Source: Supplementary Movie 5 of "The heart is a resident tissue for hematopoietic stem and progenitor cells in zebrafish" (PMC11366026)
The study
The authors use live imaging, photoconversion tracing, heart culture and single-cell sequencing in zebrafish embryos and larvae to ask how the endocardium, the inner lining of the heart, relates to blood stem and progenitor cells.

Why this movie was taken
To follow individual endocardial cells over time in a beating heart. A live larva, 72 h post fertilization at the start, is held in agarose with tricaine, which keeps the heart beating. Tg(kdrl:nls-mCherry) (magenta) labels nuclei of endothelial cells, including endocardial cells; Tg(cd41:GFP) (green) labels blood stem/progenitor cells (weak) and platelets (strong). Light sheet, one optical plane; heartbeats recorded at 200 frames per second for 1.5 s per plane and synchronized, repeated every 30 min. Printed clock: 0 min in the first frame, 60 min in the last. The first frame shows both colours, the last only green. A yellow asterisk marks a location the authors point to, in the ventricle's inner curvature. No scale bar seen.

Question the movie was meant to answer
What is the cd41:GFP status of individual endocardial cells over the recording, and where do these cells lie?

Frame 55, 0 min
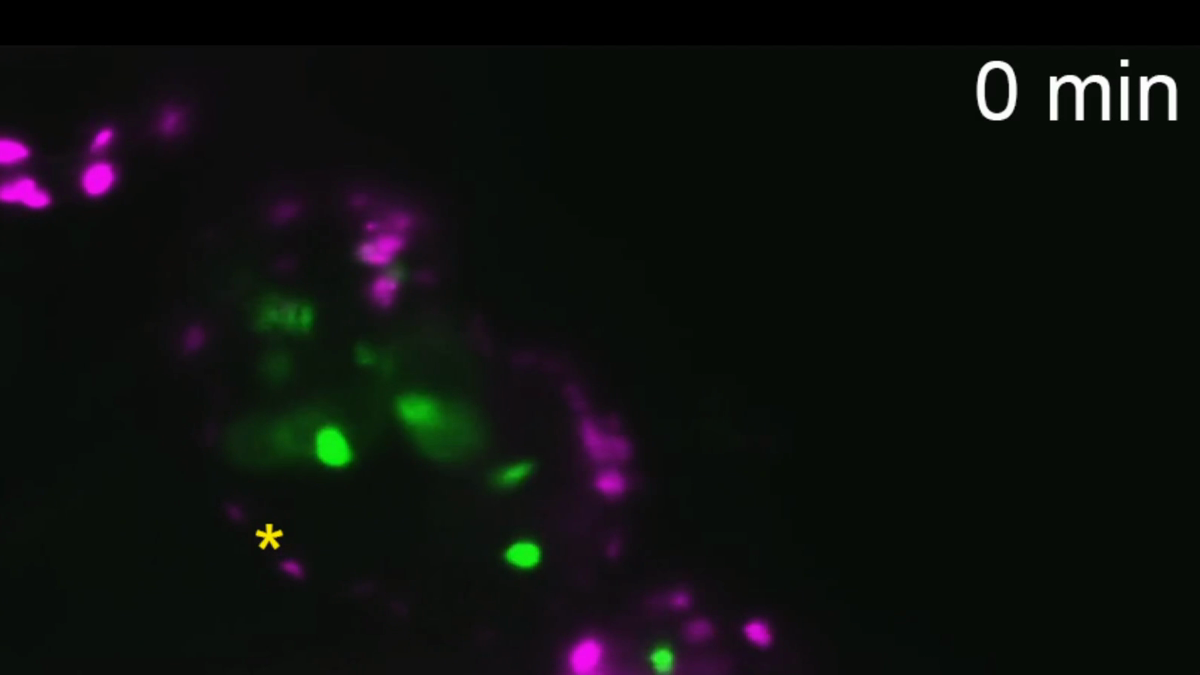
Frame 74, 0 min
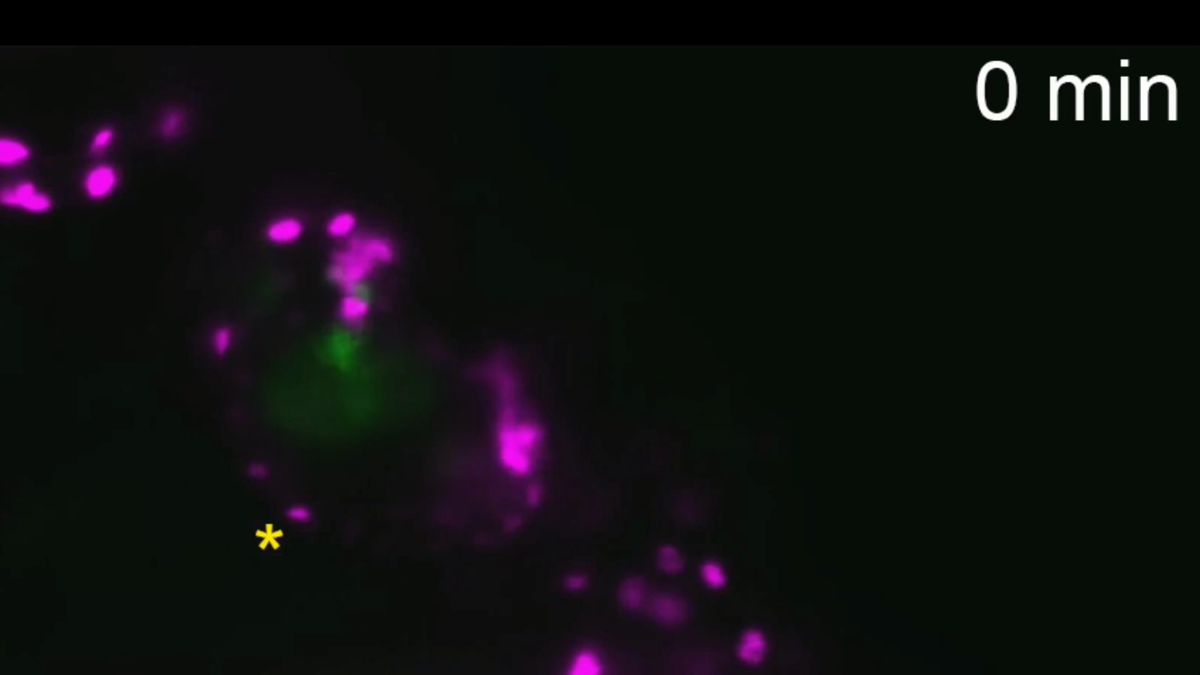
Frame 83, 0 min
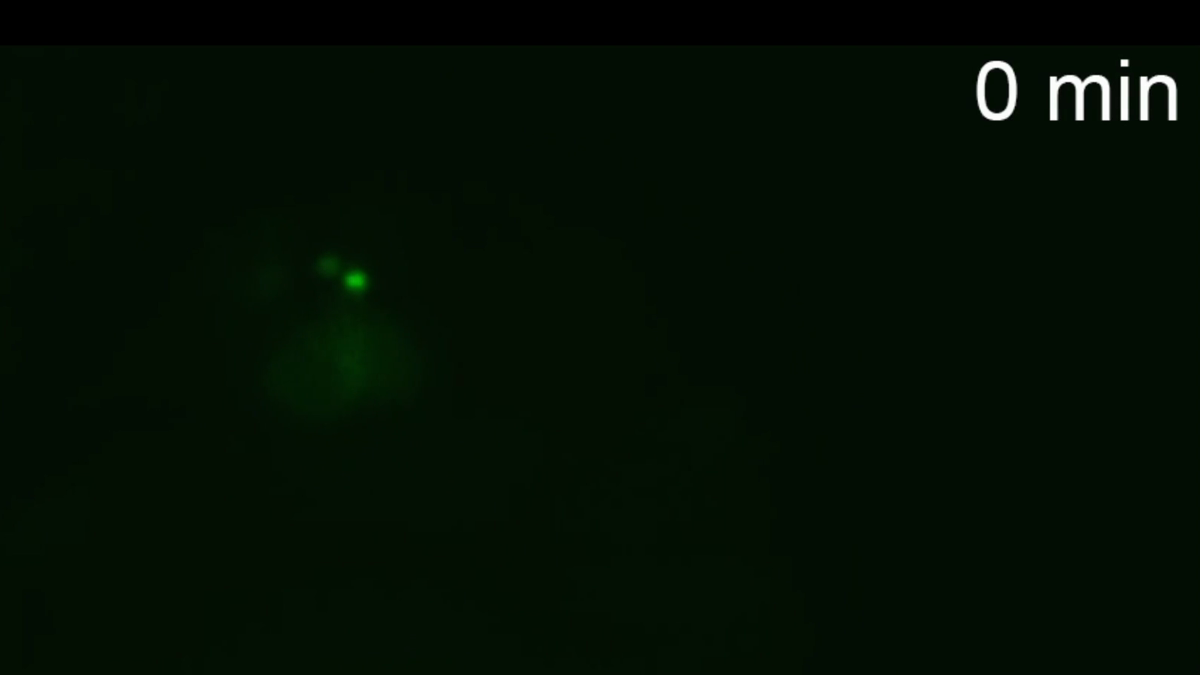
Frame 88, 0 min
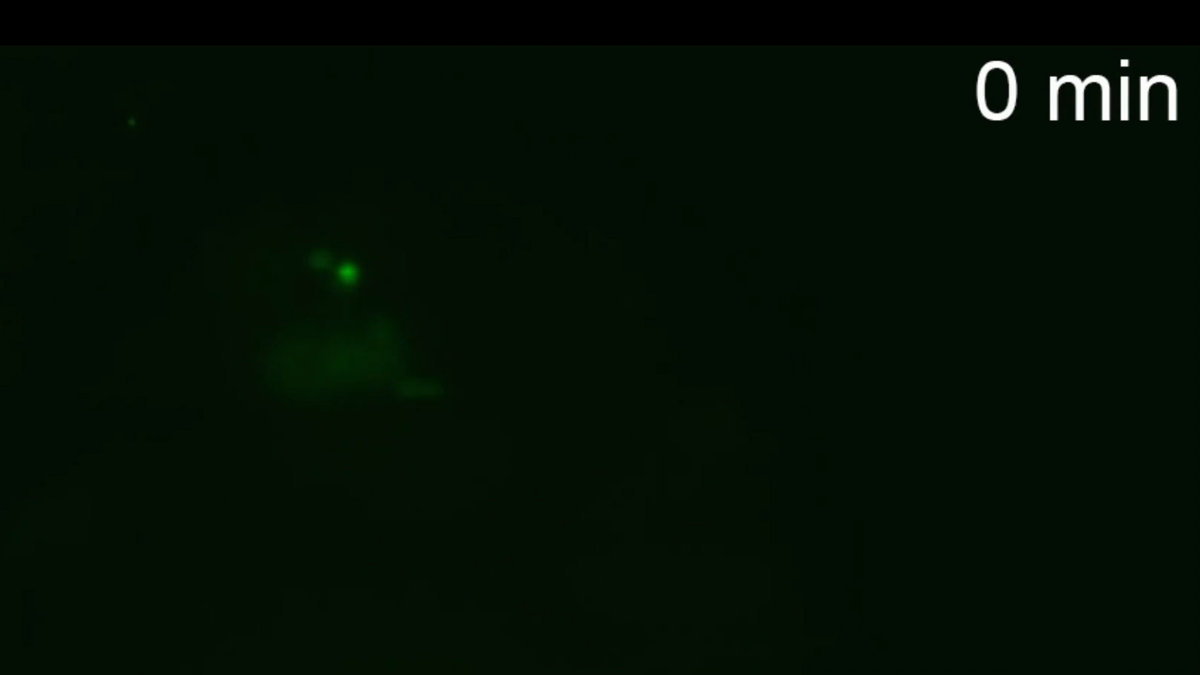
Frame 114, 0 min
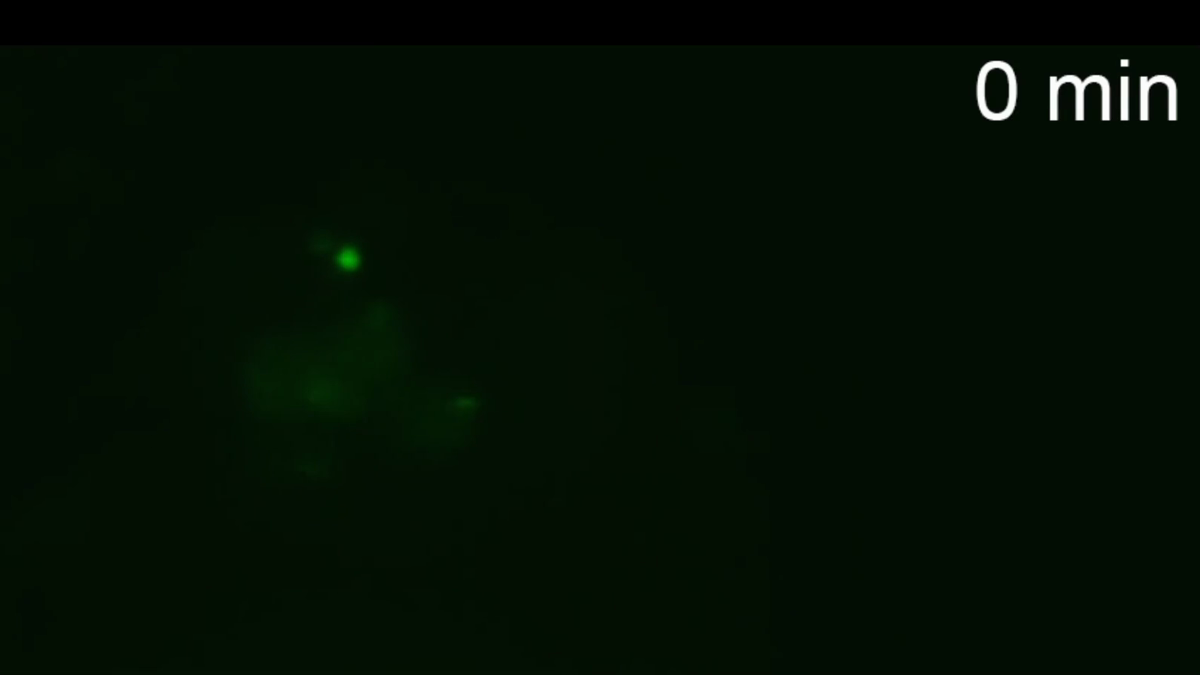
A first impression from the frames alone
One inner-curvature endocardial cell appears to go from cd41:GFP-negative to weakly and then more clearly positive within 60 min. Frames: no GFP is detectable at the mark at any phase of the 0 min beat. At 30 min a dim GFP spot sits under a bright mCherry nucleus and follows its path through the beat with GFP alone. At 60 min a nucleus there is visibly pale, and a GFP spot again follows its path. Equally bright nuclei elsewhere in the lining leave no GFP, which argues against bleed-through, and the wall pair does not brighten in parallel. Inference: the cell gains the reporter in place. The two steps reported in the summary are of similar size and extrapolate back to onset near 0 min. Because GFP needs time to fold and mature, transcription would then have started before recording began. This is probably what the authors meant to show, so its novelty lies in the timing. A different cell entering the plane, or better focus, remains possible.

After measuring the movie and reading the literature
Green cell appears beside, not in, marked cell
In this one heart, the lining cell marked at the start shows no blood-stem-cell reporter, and half an hour later the best match for it is still a reporter-free nucleus with a larger, faintly green nucleus beside it, so the movie does not establish that one cell switched on.

The decisive test, looking above and below the plane, cannot be run: the movie shows one plane, and all that follows concerns one site in one larva.

The question is whether one endocardial cell in the ventricular wall turns on a blood-progenitor reporter within an hour. The first reader saw no GFP at the mark at 0 min, a dim spot at 30 min and a stronger one at 60 min. Those spots are real. The marked nucleus has no measurable GFP at 0 min, and later GFP travels with a bright mCherry nucleus. Bright nuclei outside the heart give essentially no green, so this is not bleed-through.

What is not supported is the assumption of one cell. At 0 min the marked nucleus is small, flat and dim. At 30 min two nuclei sit there: a large round one and a small flat one. I aligned the time points on the rest of the heart, hiding the site itself. The 0 min nucleus is predicted a median 2.8 px from the flat nucleus and 28.8 px from the round one; the flat is nearer in 14 of 15 frames, with one tie. The flat nucleus has no GFP above the mirror point. The round nucleus's predicted place at 0 min holds only haze in the 5 of 9 frames where it is readable.

Some measurements pull the other way. Two neighbouring nuclei have no counterpart in one matched frame pair each, the flat nucleus has raw green of 0.3-1.4 that I attribute to its neighbour's halo, and I did not validate the alignment on known nuclei. I put the chance that the nuclei differ at 0.80. Whether the round cell entered by a section shift or by arriving on the wall is inference.

The second interval is weaker. Landmarks outside the heart change strongly before 60 min, mCherry is clipped, and GFP ratios at matched mCherry range from 0.6 to 3.6. 'Two similar steps' and onset near 0 min are not supported.

The paper itself makes the negative-to-positive claim in its text and Fig. 3E-J, and its insets show the same change of nucleus shape. Its ten planes over 7 h could settle the matter, and the authors may have tracked the cell properly there. Its wider case also rests on cultured hearts and photoconversion; mouse studies report related fates. None of the 3 other movies opened has a time course. What is new here is only this identity check.

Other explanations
1. True in-place activation (authors' reading): about 0.15. For: GFP absent at 0 min and real later; the incomplete constellation leaves room; the paper has other support for endocardial blood formation. Against: flat match in 14 of 15 frames and a separate nucleus carrying the GFP. Untested: z-planes.
2. Same nucleus merely coming into focus: about 0.03. At mCherry 10-30k and 30-50k GFP is 0 at 0 min (55 and 14 frames) but about 3.2k and 3.6k at 30 min (6 and 9 frames). This assumes both channels dim alike.
3. mCherry bleed-through: excluded for nuclei of this brightness outside the heart (88 detections, maximum excess 2.0).
4. Display scaling: could hide weak GFP at 0 min and makes 30-60 min amounts unreliable; does not make two nuclei.
5. Onset near 0 min by extrapolation: unsupported; it needs one cell and linear intensities, and the steps are unequal and clipped.
6. Rise in the 30 min round cell by 60 min: possible (1.4-1.6 fold in two middle bins), but the lowest bin falls and the section changed.

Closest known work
Nearest opened: PMC11366026 (the source). Same: the negative-to-positive sequence and 0/30/60 min timing are its own claim. Differs: it treats the nuclei as one cell. It also reports aortic hematopoietic cells, with round nuclei, attaching to endocardium. What is left as new is only the identity check on this one site; no new biology is shown.
PMC10480477 (opened in part): CD41+ hemogenic endocardial cells in mouse; passages read rest on sequencing, staining and lineage tracing, not minute-scale imaging. PMC5364549 (opened in part): mouse cardiac hemo-vascular precursors, tissue level, no live onset. Not opened, abstract only: PMC5400512, Nkx2.5 lineage in CD41+ endocardial clusters; PMC9391045, single HSPCs followed by light sheet in kidney niche. Gurung et al. 2024 is known here only through the peer review file; my search did not return it.

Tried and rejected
Focus change of one nucleus: made unlikely by GFP at matched mCherry. Bleed-through: excluded on extracardiac nuclei. Following one nucleus across clocks: not possible, two nuclei at the site at 30 min. Identity from 30 to 60 min: best whole-heart correlation only 0.73, no assignment made. Not done: alignment control on known nuclei; masked alignment for 0 min frames before 46. Two scripts failed (a check out of memory; a check no output) and were rerun in smaller form.

